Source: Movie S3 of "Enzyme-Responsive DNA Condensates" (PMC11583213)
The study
The authors build cell-free, membrane-less droplets (condensates, about 10 to 40 µm across) from four-armed DNA nanostars joined by sticky ends. Each nanostar carries a single-stranded DNA anchor to which complementary nucleic-acid strands can bind. They study how such strands load into the condensates and how nucleic-acid-cleaving enzymes act on them.

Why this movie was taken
It is one of a set made with RNA strands of different lengths. Here a 14 nt fluorescent RNA strand is added to preformed condensates; no enzyme is listed for this movie. Blue is the RNA label (probably Atto 550, the dye the paper gives for the 14 nt strand, shown in blue). Panels appear to be, left to right: bright-field, fluorescence, overlay. Imaging is epifluorescence, at 30 °C in the paper's experiments. The printed clock runs from 0 to 120 min over 121 frames, so about 1 min per frame. Scale bar 10 µm.

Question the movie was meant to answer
How is the RNA fluorescence distributed in and around the condensate over time, and does the condensate itself change?

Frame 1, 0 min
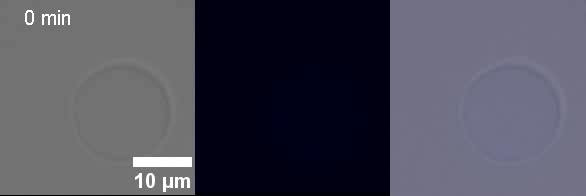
The DNA nanostars here have already condensed into a membrane-less droplet: four-armed junctions hold one another through base-paired sticky ends, giving a porous, water-rich network with no lipid barrier. The droplet is about 17 µm across, and its smooth, circular outline fits a network whose sticky ends could break and re-form while it assembled, letting surface tension round it up, although shape alone does not show how fluid it is now. Each nanostar also displays a single-stranded anchor, so the droplet is a dense store of binding sites. A complementary 14 nt RNA should diffuse in through the pores and pair with these anchors, becoming concentrated inside. How fast it penetrates probably depends on strand length, mesh size and repeated capture by anchors near the surface; a bright rim moving inward would indicate such capture-limited entry, whereas even brightening would point to fast mixing relative to binding or supply.

At the clock's zero, the condensate has bound little RNA: the label is close to dark everywhere, with only a very faint excess inside the droplet in the overlay and no bright rim. Loading has probably only just begun, though so weak a signal cannot yet reveal its internal pattern. With no enzyme listed, the network is not expected to be cut.

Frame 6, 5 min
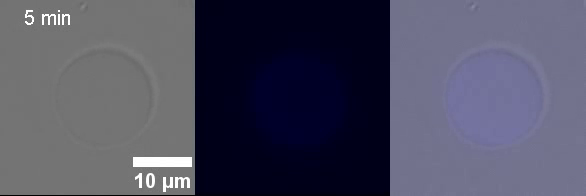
The condensate is now concentrating the 14 nt RNA. Label inside rises step by step over these five minutes, from barely detectable to a faint disc filling the droplet's outline. The surrounding solution brightens slightly too, so free RNA is probably still arriving around the droplet while the network captures it. RNA is therefore entering faster than it leaves, most likely because it pairs with the anchors, although the movie alone cannot separate pairing from weaker partitioning.

The RNA is already somewhat richer toward the outside: a broad outer zone is about 10 to 15% brighter than the centre. A sphere filled evenly through its depth would look brightest at the centre, where the light path is longest, so the core is probably still poor in RNA. Similar DNA condensates fill this way, with strands occupying anchors progressively from the outside inward (PMC9523701). The signal is weak here, so the depth of this outer layer cannot be read.

The droplet stays round and about 17 µm wide, only drifting as a whole, so this early loading has not visibly swollen or loosened the sticky-end network.

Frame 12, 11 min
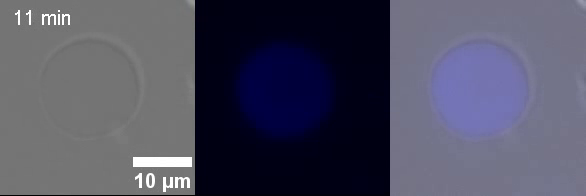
The condensate keeps accumulating the 14 nt RNA, its label climbing minute by minute to a clearly visible disc with no plateau. The surrounding solution, which had brightened slightly by 5 min, now dims, losing about a quarter of its displayed level. Anchors in this and other condensates are therefore probably drawing free RNA out of solution faster than it is replaced. Strands that pair should stay: in similar condensates a 14 nt binding domain does not detach on the time scale of such experiments (PMC9523701), although that pairing was DNA to DNA.

The RNA is becoming more even. The outer zone is now only about 6% brighter than the centre, as the core begins to catch up, but a nearly flat disc still means outer enrichment, because a uniformly filled sphere should look brightest at its centre. The signal is also several percent stronger on one side and along the lower edge.

At 9 min a small elongated particle beside the droplet carries label brighter than the droplet itself, for a single frame. A minute later an out-of-focus object lies at about the same place without clear label, so it may be the same particle leaving focus.

The network remains round and about 17 µm wide, so the added RNA, with its extra negative charge, has not visibly swollen it.

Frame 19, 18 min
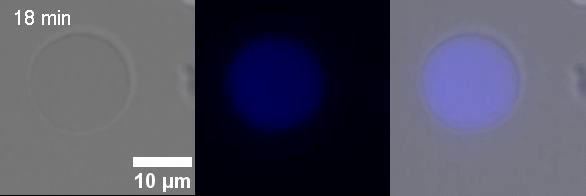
The condensate is still loading 14 nt RNA at 18 min, but already more slowly: its label gains about a quarter to a third less per minute than between 5 and 11 min. The surrounding solution dims further and bottoms out at about 16 min. Free RNA near the droplet has probably been largely captured, so a shrinking supply is a likely reason for the slowing, although the display cannot show how little remains.

The RNA no longer favours the outside. Centre and outer zone match at about 14 min, and by 18 min the centre is slightly brighter, so strands are filling the core. The profile is still flatter than an evenly filled sphere would give, so the core probably lags. The one-sided bias persists at about 5%; material on the weaker side might compete for RNA, but uneven illumination could produce the same pattern.

The network stays smooth, round and about 17 µm wide, so further binding has neither visibly swollen nor dissolved it. A nearby object drifts in a similar direction, pointing to flow or stage movement rather than a response of the condensate.

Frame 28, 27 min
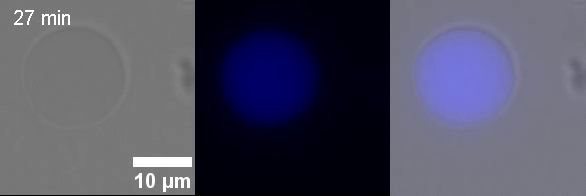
The condensate is still taking up 14 nt RNA at 27 min, but at less than half the pace of the previous interval, and without levelling off. The solution stays at the low level it reached by about 16 min. Free anchors therefore probably remain, captured strands are not visibly being lost, and the droplet seems to be living on a thin residual supply, perhaps RNA diffusing in from farther away.

The RNA profile is now more dome-like, strongest across a broad centre and fading toward the edge. The centre gains faster than the outer zone, but the outer zone still brightens, so the core is filling rather than the outside emptying into it, although a slight focus change could also soften the edge. The one-sided bias is now about half as strong, which argues against a lasting asymmetry in binding or supply.

The DNA network remains round and about 17 µm wide, so its sticky-end junctions accommodate the extra strands without visible swelling or loss of material.

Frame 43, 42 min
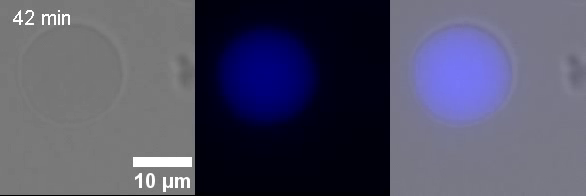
The condensate is still loading 14 nt RNA at 42 min, and the slowing continues: the label inside gains per minute about two-thirds of what it did between 18 and 27 min. Slowing would be expected as free anchors fill or as the RNA supply is depleted. The solution has stayed at its low level, which favours a depleted supply, but filling anchors could contribute, and the display is not a calibrated measure of bound RNA.

The added RNA shows most strongly across the centre, steepening the dome seen at 27 min, with no rim. The profile now comes close to that of a sphere filled evenly through its depth, so the core has nearly caught up with the outside. The outer zone also keeps brightening, so fresh strands are probably still arriving. Some RNA may spread inward by unbinding and rebinding or by riding on mobile nanostars, and a focus change could contribute.

The DNA network remains round and about 17 µm wide, so continued pairing has not visibly weakened its sticky-end junctions.

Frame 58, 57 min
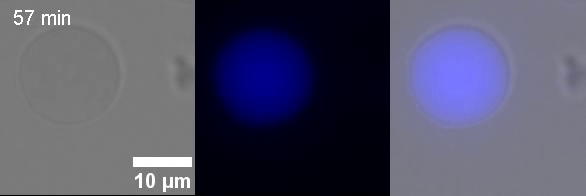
The condensate is still gaining 14 nt RNA at 57 min, but only slowly: its label edges up over these 15 min, most clearly in the centre, with no burst and no loss. Capture therefore still slightly exceeds release, and the gradual slowing I suggested at 42 min continues. Filling of anchors or a shrinking local supply of RNA could explain it, but bleaching of the dye under repeated exposure, or self-quenching as labels crowd together, could also flatten the curve while binding goes on.

The RNA keeps its broad, now nearly centred dome without a rim, so the late gain fits strands added throughout the droplet's depth. This further weakens the idea of a lasting one-sided bias in binding.

The DNA network stays round and about 17 µm wide. That is expected if RNA pairs with the anchors and leaves the sticky ends that hold the nanostars together largely undisturbed.

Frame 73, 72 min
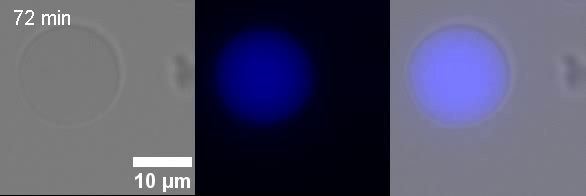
The condensate is approaching a steady level of bound 14 nt RNA. Its label gains only about 4% between 57 and 72 min, little more than the largest steps between neighbouring minutes, so uptake now barely exceeds loss of visible label. The anchors may be nearly full, or the nearby RNA nearly used up. Bleaching or self-quenching could also hide a little continued binding, so a flattening signal alone does not prove saturation.

The RNA keeps the same broad, centred dome, with no rim and no dark core. Its profile matches that expected of a sphere filled evenly through its depth, and it holds steady as loading slows, so strands have probably already spread to the core. The overlay's wider flat centre is probably display clipping rather than redistribution.

The DNA network stays round and about 17 µm wide, and the surrounding solution stays near dark, so the loaded droplet shows no sign of swelling, dissolving or shedding its RNA.

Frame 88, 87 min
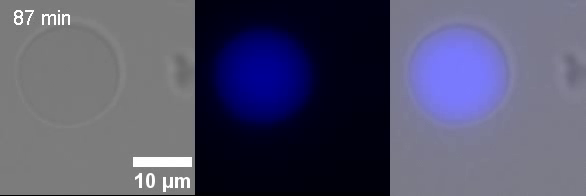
The condensate holds a near-steady load of 14 nt RNA from 72 to 87 min: its label creeps up by only 1 to 2%, and the broad, centred dome keeps its shape. With loading this slow, strong bleaching or net escape of RNA should now appear as dimming. None is visible, so bleaching is probably a smaller part of the plateau than I allowed earlier, unless slow binding happens to offset it.

The bound RNA is therefore probably retained by stable pairing with the anchors, although individual strands could still exchange with solution without altering the total. Whether the anchors are full or the free RNA is used up remains open: the solution has been dim since about 16 min, which suits a used-up supply, but full anchors are not excluded. Adding more RNA would tell these apart.

The DNA network stays smooth, round and about 17 µm wide, so the loaded droplet keeps its sticky-end cohesion with no visible swelling, shrinkage or loss of material.

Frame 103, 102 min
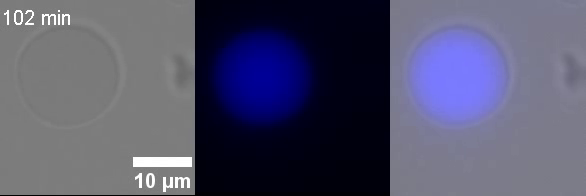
The condensate barely changed between 87 and 102 min: it keeps its 14 nt RNA, the label inside gaining at most another 2%. The near-plateau has now lasted about 30 min, and because the fluorescence panel is not at the top of its display range, clipping probably does not create it.

This stability also suggests that the bound RNA is largely intact. If a contaminating nuclease were cutting it, short labelled pieces would pair weakly with the anchors and diffuse out, dimming the droplet. In this study's companion recording of 14 nt RNA with RNase H, label survives only in a shrinking core and is almost gone within a minute or so. No such loss appears here, although a labelled fragment long enough to stay paired would go unnoticed, and the unchanged broad dome gives no sign of RNA being lost from the edge inward.

The DNA network stays round and about 17 µm wide, so its sticky-end cohesion appears to tolerate prolonged RNA loading.

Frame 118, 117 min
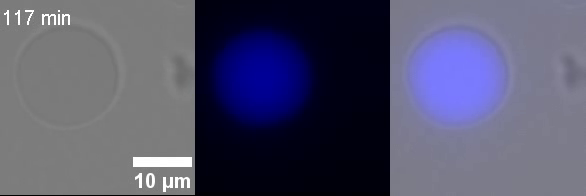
The condensate did not visibly change between 102 and 117 min: it holds its 14 nt RNA at the same level, in the same broad, centred dome, while the surrounding solution stays near dark. The near-plateau now spans about 45 min, so capture and loss remain balanced and the droplet is probably close to its final load under these conditions. Whether full anchors or exhausted free RNA set that level is still unresolved.

Over the whole movie, the droplet took up about 60% of its RNA in 18 min and 85% in 42 min, then slowed and nearly levelled off after about an hour. RNA favoured the outside during the first 10 min or so, then filled the core without a sharp front. The DNA network stayed round and about 17 µm wide throughout. Anchor pairing therefore probably spares the sticky ends that hold the network together, although small changes in density or fluidity would not show here.

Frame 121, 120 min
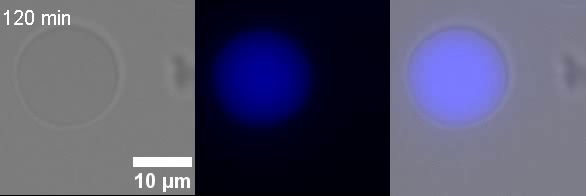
The condensate did not visibly change between 117 and 120 min. It ends the movie holding its 14 nt RNA in the same broad, centred dome, with the label varying no more than from minute to minute and the surrounding solution near dark. Capture and loss of RNA therefore remain balanced, most simply because strands stay paired with their anchors, though exchange with solution cannot be seen here.

The network is still smooth, round and about 17 µm wide, so two hours of loading have not visibly disturbed the sticky-end junctions. The final dome is what an evenly filled sphere should give, whereas the early minutes showed more RNA toward the outside. This short strand was therefore probably captured by outer anchors first and reached the core over tens of minutes, while depletion of free RNA slowed the later filling. Blur in epifluorescence still hides the exact depth and sharpness of that early layer.

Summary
Four-armed DNA nanostars, joined by base-paired sticky ends, form a porous droplet without a membrane. Its single-stranded anchors can bind complementary RNA, probably concentrating strands that diffuse in from solution.

At 0 min the condensate was almost unlabelled. By 5 min the 14 nt RNA was detectable throughout its outline, with an outer zone about 10 to 15% brighter than the centre. This excess faded, centre and outer zone matched at about 14 min, and by 42 to 57 min the profile was the dome expected of an evenly filled sphere. Label in the solution rose slightly for 5 min, then fell to a low level by about 16 min. The droplet reached about 60% of its final load by 18 min, 85% by 42 min and 92% by 57 min, then crept up by a few percent to a plateau that held to 120 min. The plateau could mean depleted RNA, full anchors or, less likely, bleaching balanced by slow binding.

The droplet stayed round and about 17 µm wide, so binding left its sticky-end cohesion visibly intact. A shared drift with a neighbouring object, and a similar drift in the study's other loading movies, point to flow or stage movement rather than a response.

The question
The 14 nt RNA accumulates inside the condensate, while the surrounding solution stays far dimmer. Comparing 0, 18 and 57 min shows progressive loading; 87 and 120 min show retention at a plateau. RNA is enriched toward the outside in the first 10 min or so, then fills the core; the late profile fits RNA spread evenly through the depth.

The condensate shows no visible swelling, dissolution or splitting. Size changes of a few percent would be hidden by focus and edge blur.

The movie clearly answers where RNA collects and whether gross shape changes, but only partly answers how it is distributed within: epifluorescence mixes depths, so the thickness and sharpness of the early outer layer cannot be read. It does not measure anchor occupancy, exchange or internal fluidity.

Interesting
1. Loading takes tens of minutes, although a free 14-mer should cross the droplet in seconds: a 16 nt DNA strand in similar condensates diffuses at roughly 10 to 40 µm²/s (PMC9523701). The solution dims while the droplet loads, so depletion of free RNA probably slows the later filling. Solution signal also falls early in the study's 25 and 40 nt movies, though a drifting camera background is not excluded. Varying RNA dose, droplet number and anchor density would test this.

2. RNA fills from the outside inward, as in related condensates where strands occupy anchors progressively (PMC9523701). In the study's 25 and 40 nt loading movies the dim centre is still present at about 30 min and goes only by about an hour, whereas here it is gone by about 15 min. A shorter strand penetrating faster would explain this, but dose and droplet differ between movies. Confocal sections at matched RNA doses would settle it.

3. A small particle beside the droplet carries strong label at 9 min for one frame, and an out-of-focus object nearby shows little label afterwards. Something other than the round droplet can therefore carry label, and the later dark object is no evidence for anchor-specific capture. The particle could be a DNA fragment or labelled debris. Condensates lacking anchors, or a scrambled RNA, would be the proper controls.

